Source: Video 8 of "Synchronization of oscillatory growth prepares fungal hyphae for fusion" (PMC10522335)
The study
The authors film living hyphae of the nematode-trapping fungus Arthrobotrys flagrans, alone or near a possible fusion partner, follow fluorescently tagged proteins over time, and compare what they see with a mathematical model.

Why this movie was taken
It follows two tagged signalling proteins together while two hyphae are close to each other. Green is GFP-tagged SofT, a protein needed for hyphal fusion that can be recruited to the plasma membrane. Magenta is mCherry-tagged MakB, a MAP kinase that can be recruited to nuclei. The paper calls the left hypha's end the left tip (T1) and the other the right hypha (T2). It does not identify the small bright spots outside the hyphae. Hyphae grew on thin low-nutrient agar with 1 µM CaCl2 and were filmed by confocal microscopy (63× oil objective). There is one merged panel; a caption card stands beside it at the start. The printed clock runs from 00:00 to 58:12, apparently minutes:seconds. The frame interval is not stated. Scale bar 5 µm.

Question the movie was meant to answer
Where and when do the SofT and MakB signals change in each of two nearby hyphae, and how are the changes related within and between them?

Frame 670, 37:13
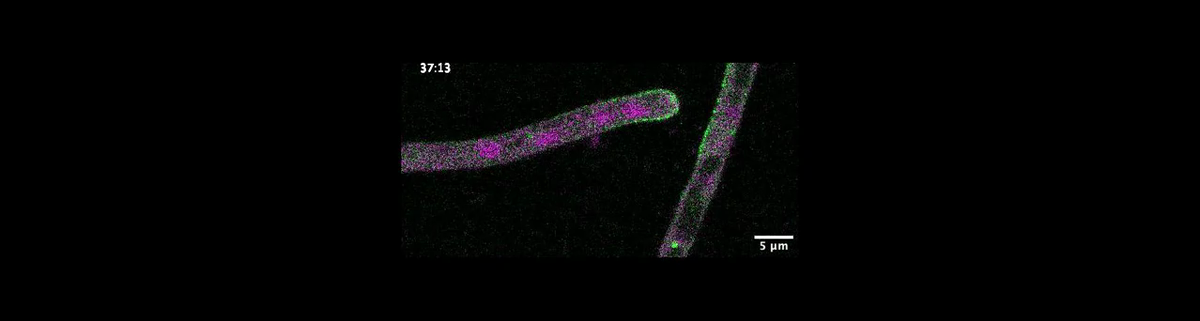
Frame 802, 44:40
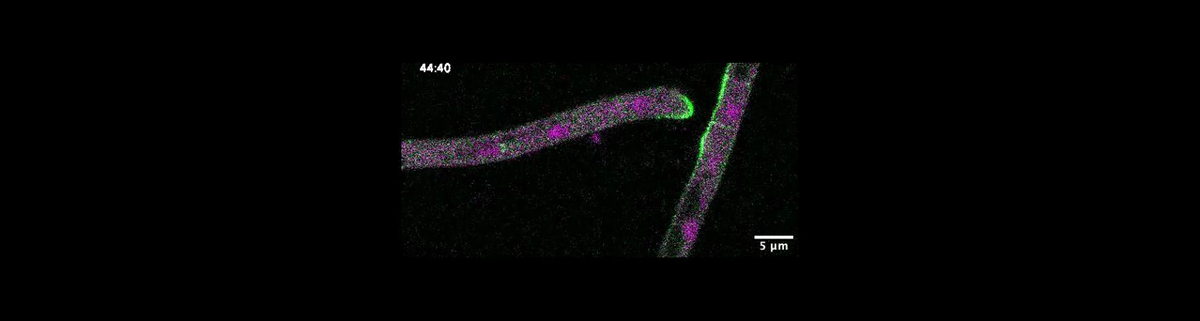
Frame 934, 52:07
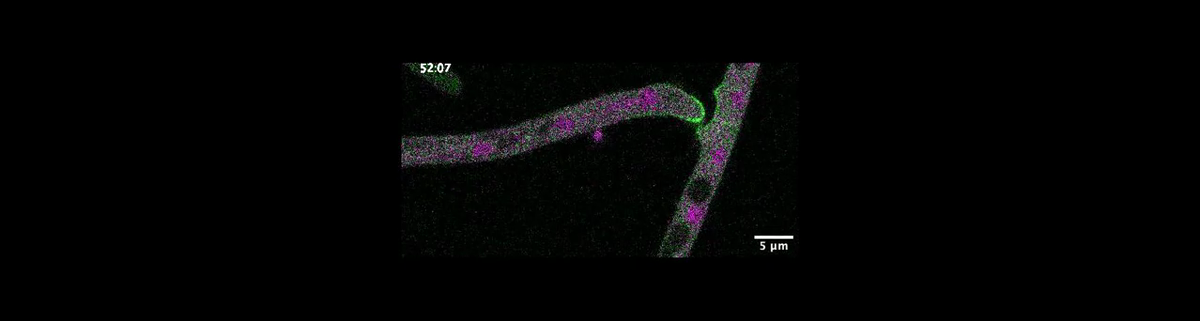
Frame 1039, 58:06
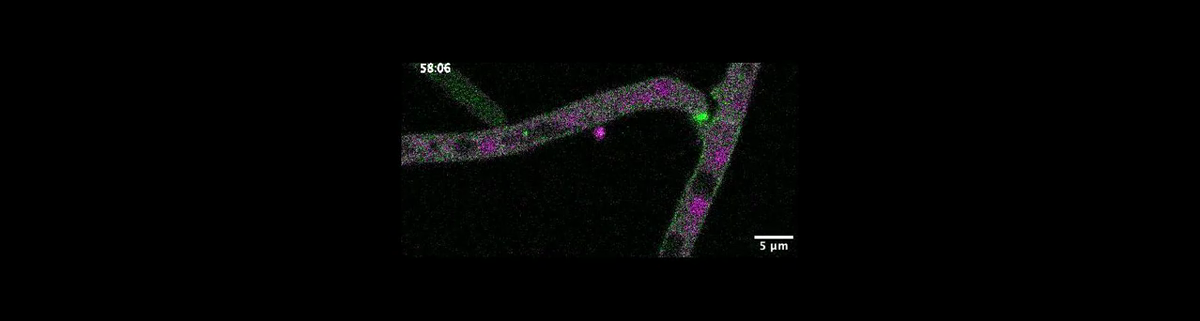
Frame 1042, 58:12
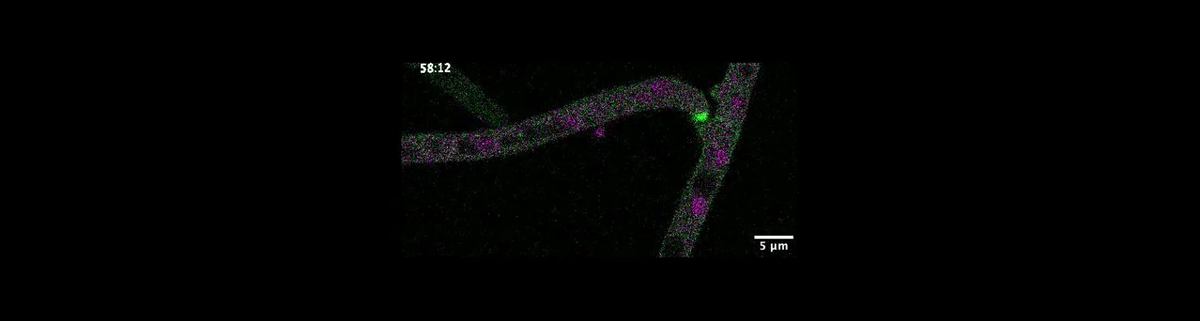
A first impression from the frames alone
T1's membrane SofT alternates between a broad thin rim and a compact bright cap, rather than between on and off. In T1's MakB-high turns SofT forms a thin rim running back along the flanks (37:13, 43:05). In T2's turns SofT is often still bright but confined to the extreme tip (38:07, 39:42, 44:40), while T1's flanks are low. T1 thus seems to hold two SofT pools: a flank pool in step with nuclear MakB and an apical pool that outlasts it. Inference: the rim may contract or be swept into the tip, or the apical pool may be stabilised by local secretion or by partner signal. A single 'tip SofT' measurement would mix the two and blur or even invert the apparent phase.

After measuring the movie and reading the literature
One fusion protein, two beats per hypha
In one filmed hypha approaching its fusion partner, SofT formed a bright cap at the tip and then, about 40-50 seconds later, a thin rim along the sides in step with the cell's own kinase, in seven of seven cycles, so a single tip measurement mixes two opposed rhythms.

What went against my reading comes first. I had proposed that dialogue reverses SofT at the tip only. The lone two-colour hypha of Video 7 should then have shown tip and sides together with its own MakB. It did not: the last micrometre was already opposed to MakB (-0.54), the subapex was in step (+0.73), and the farther flank was unrelated (-0.16). The apical signal was weak and followed cytosolic GFP, so it may not be a cap, but I cannot claim that dialogue creates the opposition. In Video 5 cap and rim already alternate in the paper's orientation phase. I have narrowed the claim and lowered its probability.

What is seen is firm for one hypha. Unrolling T1's tip membrane shows a bright cap within 2-3 um of the tip, then a thin rim reaching at least 8 um back. Apex and flank were anticorrelated in seven of seven cycles. The rim follows own nuclear MakB (about +0.8); the apex opposes it (-0.57) and follows the partner's. Red signal in the same band is nearly flat and clipping is negligible.

The first reader's order needs correction. It is cap, rim, brief near-off, new cap. The apical pool does not outlast the rim, and there is a short off state.

Earlier in the same hypha, apex, subapex and flank rose together with own MakB (+0.54 to +0.84), weakening in the transition to +0.34 to +0.41. Thus subapical SofT in step with own MakB before dialogue holds in two of two two-colour hyphae (33, 40), and its persistence on the flank in dialogue in one of one. T2 agrees only partly: focal patches precede a broad sheet, but the patches overlap the sheet and correlate weakly with either MakB. In Video 5, five cap peaks alternate with five flank peaks, though zero-lag correlation is only about -0.2 and MakB is not tagged.

Two mechanisms remain close: two recruitments, or one pool starting at the tip and spreading back. The phase step over 2-4 um, second apical peak and cytosolic dip favour two; the cap's constant lead favours a wave. Neither is tested.

The source paper reports whole-cell decoupling from small areas: the edge in lone hyphae, the apex in one pair, and an unstated position in this one. Its images hold caps and rims, undiscussed. The Neurospora papers, read in part, describe tip alternation without a SofT rim. What stays new is that, in this hypha, 'decoupling' applies to the tip and not to the flank.

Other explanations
(1) One pool that starts as a cap and spreads back as a wave (about 40%). For: cap leads rim by 40-50 s in both pairs; early Video 5 bands open outward (29). Against: in T1 the phase steps over 2-4 um and is then flat, the apex peaks again with the rim, and cytosol is lowest at the rim (12, 16, 33). FRAP or photoconversion is needed and cannot be done here. (2) Rim contracting into the cap (about 3%): a near-off state intervenes. (3) Focus, drift, display (about 2%): see checks. (4) Contour mixing with cytosol or partner glow (about 5% as sole cause): pattern is plain in raw frames (2, 17), though it may well explain the Video 7 apex signal.

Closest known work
Nearest: PMC10522335 (source, opened). Same movies; reports a whole-cell phase switch. Left as new: the within-cell cap/rim phase difference and a flank still in step with own MakB in T1. PMC13075794 (opened in part): N. crassa SO alternates between tips; EOP-1 coincides with SO and oscillates in lone cells; no rim pool in passages read. PMC4238974 (opened in part): HAM-5 and MAK-2 at tips out of phase with SOFT; HAM-5 puncta also at the periphery. PMC4154660 (search abstract only): PRO40/SO as cell wall integrity scaffold. Haj Hammadeh 2022 not found in the open set, unchecked.

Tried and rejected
First T1 segmentation merged the hyphae (5). First T2 edge kymograph misplaced (16), replaced by band maximum (19). First Video 5 contour failed, numbers discarded (25); second ragged after contact (29). First Video 7 measure gave apex-MakB -0.70 and flank-MakB +0.28 (34); I had set it aside wrongly; the redo confirmed the negative apex (40). Video 1 'MakB' values are meaningless, no MakB there. Dropped: 'dialogue reverses the tip' as a general claim.

